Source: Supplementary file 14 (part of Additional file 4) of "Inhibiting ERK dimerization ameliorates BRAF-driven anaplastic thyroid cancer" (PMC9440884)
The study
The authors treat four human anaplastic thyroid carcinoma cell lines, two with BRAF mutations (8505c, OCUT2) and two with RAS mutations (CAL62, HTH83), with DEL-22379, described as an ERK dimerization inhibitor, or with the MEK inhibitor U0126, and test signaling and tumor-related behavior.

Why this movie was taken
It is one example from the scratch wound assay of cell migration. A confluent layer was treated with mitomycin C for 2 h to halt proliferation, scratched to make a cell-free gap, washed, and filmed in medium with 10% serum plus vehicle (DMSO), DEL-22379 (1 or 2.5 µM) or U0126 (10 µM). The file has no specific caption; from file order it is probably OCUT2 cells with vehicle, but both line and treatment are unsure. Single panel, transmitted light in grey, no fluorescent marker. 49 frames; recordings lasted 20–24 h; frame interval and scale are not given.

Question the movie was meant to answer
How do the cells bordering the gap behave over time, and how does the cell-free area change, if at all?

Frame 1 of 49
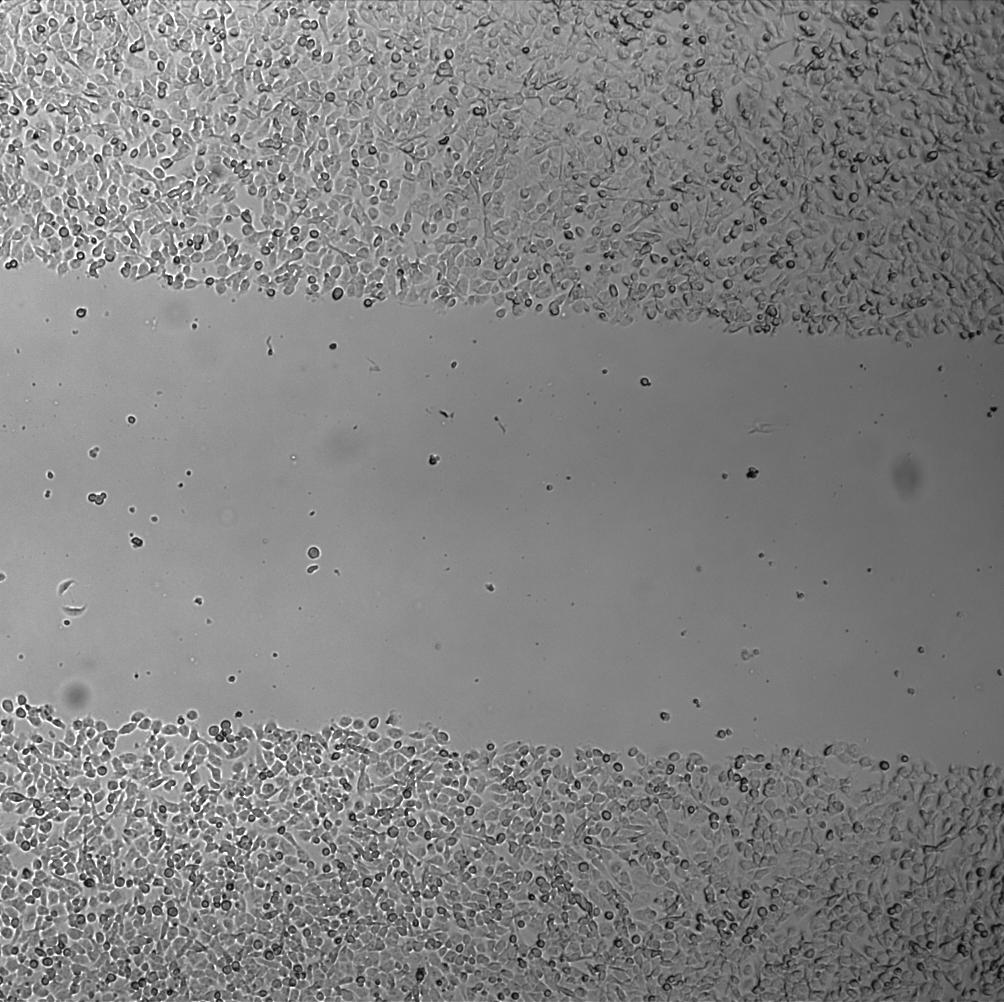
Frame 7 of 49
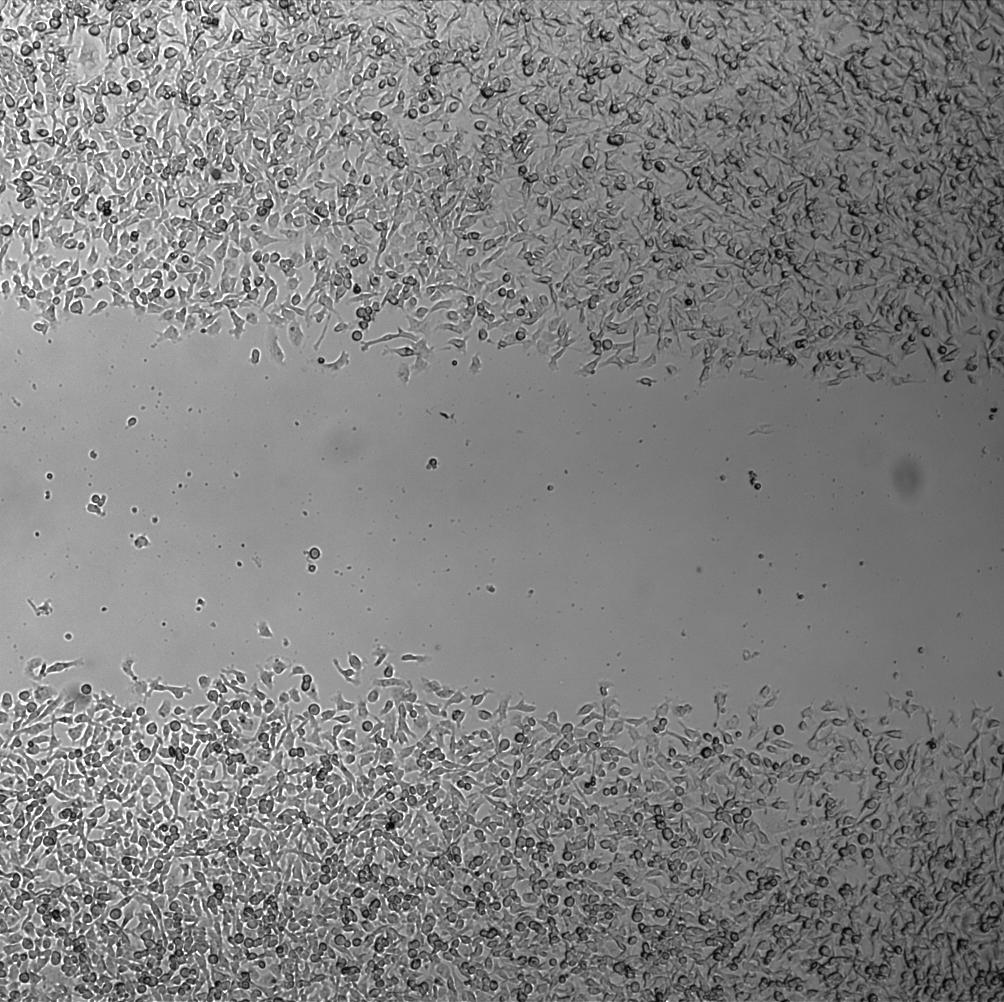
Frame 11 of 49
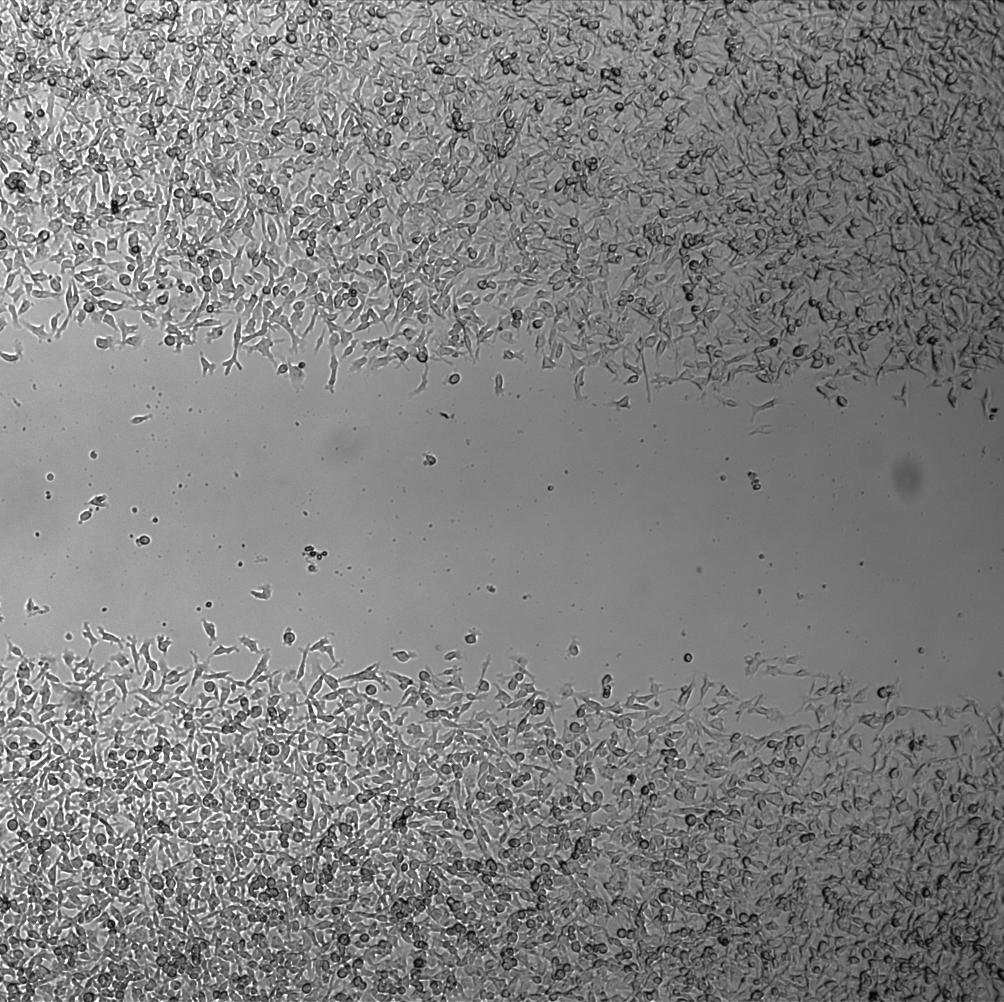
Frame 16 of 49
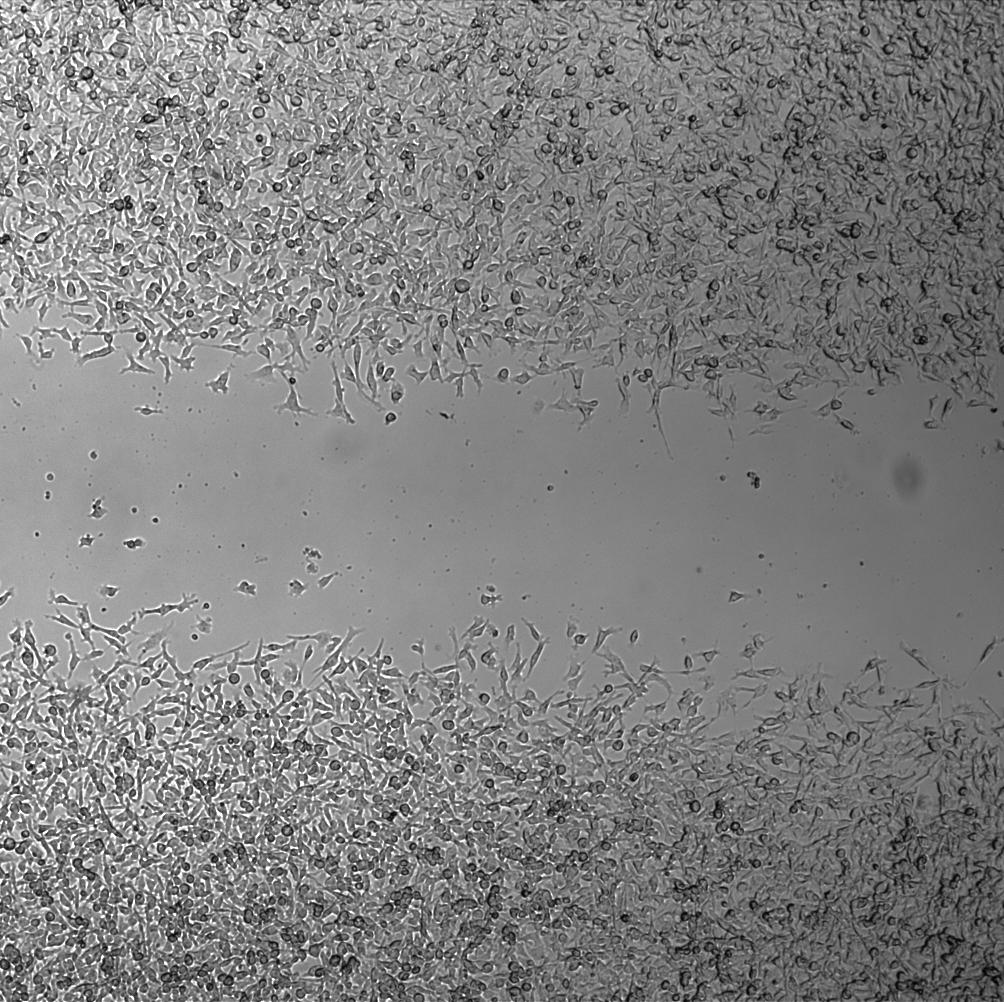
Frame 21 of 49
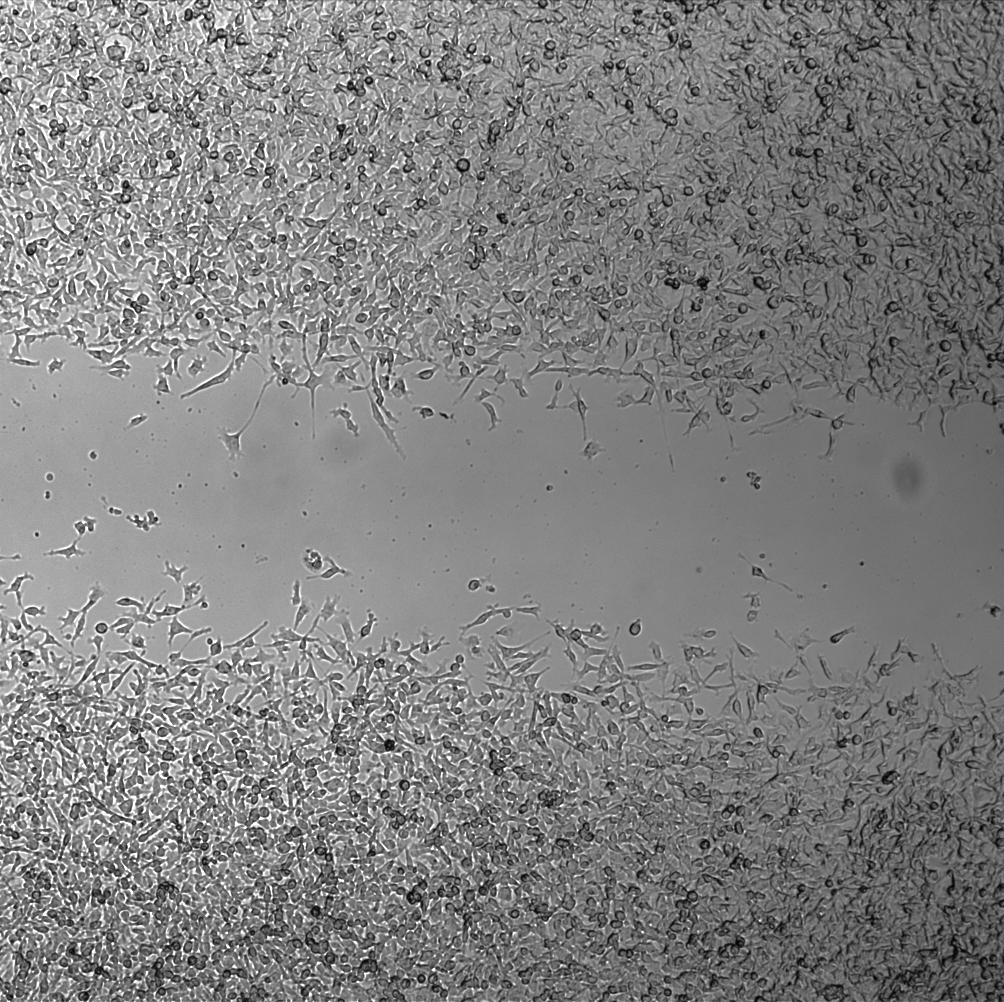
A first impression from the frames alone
The layer becomes more crowded while it supplies cells to the wound. Seen: at frame 1 the upper layer has fairly large, flat polygonal cells with small spaces. By frames 38-49 the same area holds smaller, tightly packed cells with many dark rounded ones on top, while the dense fronts have covered roughly 70-75% of the gap and only the strip at the edge loosens. Established: if division is blocked and cells only crawl outward, the source layer should thin or its cells should spread. Inference: the cell budget does not balance under pure migration. Residual proliferation, a layer-wide loss of spread area, or inflow from outside the field could supply the difference. This matters because gap closure is being read as migration alone.

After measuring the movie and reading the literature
Some cells divide in a division-blocked wound test
In a wound-closure film whose protocol used a drug to stop cell division, roughly 15 cells were seen to round up and split, while the layer behind looked rounder, darker and more crowded; whether division caused that look, or helped close the wound, was not tested.

What is missing comes first. No rise in cells per area was shown: every counter failed its check, and frame 49 is too overlapped to count. There was no mitomycin-free film and no nuclear or EdU marker, so neither failure of the drug nor the share of division in wound closure is tested.

What is seen is a change of appearance. Both layers are flat and polygonal at frame 1 and rounded, overlapping and topped with dark clumps at frame 49. The dark fraction rises about 2.6-fold in the top layer and 1.8-fold in the bottom at nearly steady brightness. About half of this is done by frame 7, near 3 h if the film spans 24 h, while cells visibly retract and elongate. That is too early for growth to be the main driver. Serum was restored at filming, so serum-driven retraction is a fair but untested inference.

Division is also seen. A lone cell rounds at frame 27, is a doublet at 28, and its daughters respread by 29-31; another divides at frames 21-22. By eye, roughly 15 of the 48 best-scoring rounded objects go from round to doublet, at about frames 20-39; the 48 include repeats, and many show no split. One cell becomes four-lobed and then at least three cells, but similar lobed objects nearby leave blebbing or overlap open. In file 17 at least 12 of 48 candidates split.

Several results count against division as the main cause. File 17 has divisions yet its dark fraction only dips and returns, and file 18 reverses by eye. The look does strengthen in files 15, 16 and 10, where I did not score division. Inflow is weak: about 8 px in at the bottom but 8 px out at the top, where darkening is greater; side margins were not mapped. Settled dying cells may form the clumps. Focus drift is unlikely, but my debris test had no usable objects.

File order alone suggests the cell line and treatments. Fig. 3D, the plot of this assay, shows relative migration only, and the Methods say mitomycin halts proliferation. The nearest paper I opened, PMC4506581, counts rising density behind a closing PC-3 wound and attributes it to proliferation. What remains new is small: visible divisions in two films of this assay. The reader's doubt about pure migration is fair; the cell budget itself is unproven.

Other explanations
Probabilities are for being the largest cause of the crowded look. 
1) Loss of spread area, no added cells: 50%. For: fast early rise and visible retraction. Against: does not explain the piled clumps, and divisions do occur. 
2) Dying or detached cells settling on top: 15%. For: dark clumps; Fig. 2C shows a substantial dead fraction in OCUT2 DMSO at 24 h. Against: not tracked; line identity unsure. 
3) Inflow from outside the field: 8%. For: about 8 px inward at the bottom outer band. Against: about 8 px outward at the top, yet the top darkens more. Sideways inflow at the left and right margins was not mapped, and correlation may be biased towards zero. 
4) Focus or illumination drift: 7%. Against: steady brightness and real outline changes. Not excluded: the debris focus test found 0 usable objects. 
5) Doublets are two cells meeting, not dividing: likely for a few candidates, unlikely for the isolated case at frames 27-28.

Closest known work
Nearest opened: PMC4506581 (passages). In PC-3 scratch assays, density well behind the edge increases with time and is attributed to proliferation. Same: thickening behind a closing wound read as division. Differs: density was counted there and not here; the passages returned do not describe a mitomycin block. 
PMC12578354 (opened, one passage): models separating migration and proliferation in cancer wound assays; nothing on mitomycin in what was returned. 
PMC4370869 (abstract opening only): mitomycin-treated 3T3 feeder cells may keep proliferating. Same: failed arrest. Differs: no wound. 
PMC4208362 (abstract opening only): front speed depends on motility and proliferation rate. 
Left as new: only that divisions are visible in two films of this thyroid cancer wound assay.

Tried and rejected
Blob density: flat everywhere, poor overlay. Autocorrelation minimum: unstable. Ring count in the layer: misses visible cells. Texture wavelength: no change. Manual count at frame 49: overlap. Debris focus test: 0 objects. A stricter division search gave 13 hits with repeats of the same cells. First measuring script returned nothing. The last candidate script returned two sheets but no text, and none for file 15. A rounded cell in the gap stays put over frames 34-41 and is 8-shaped at 42; not followed further and not counted.

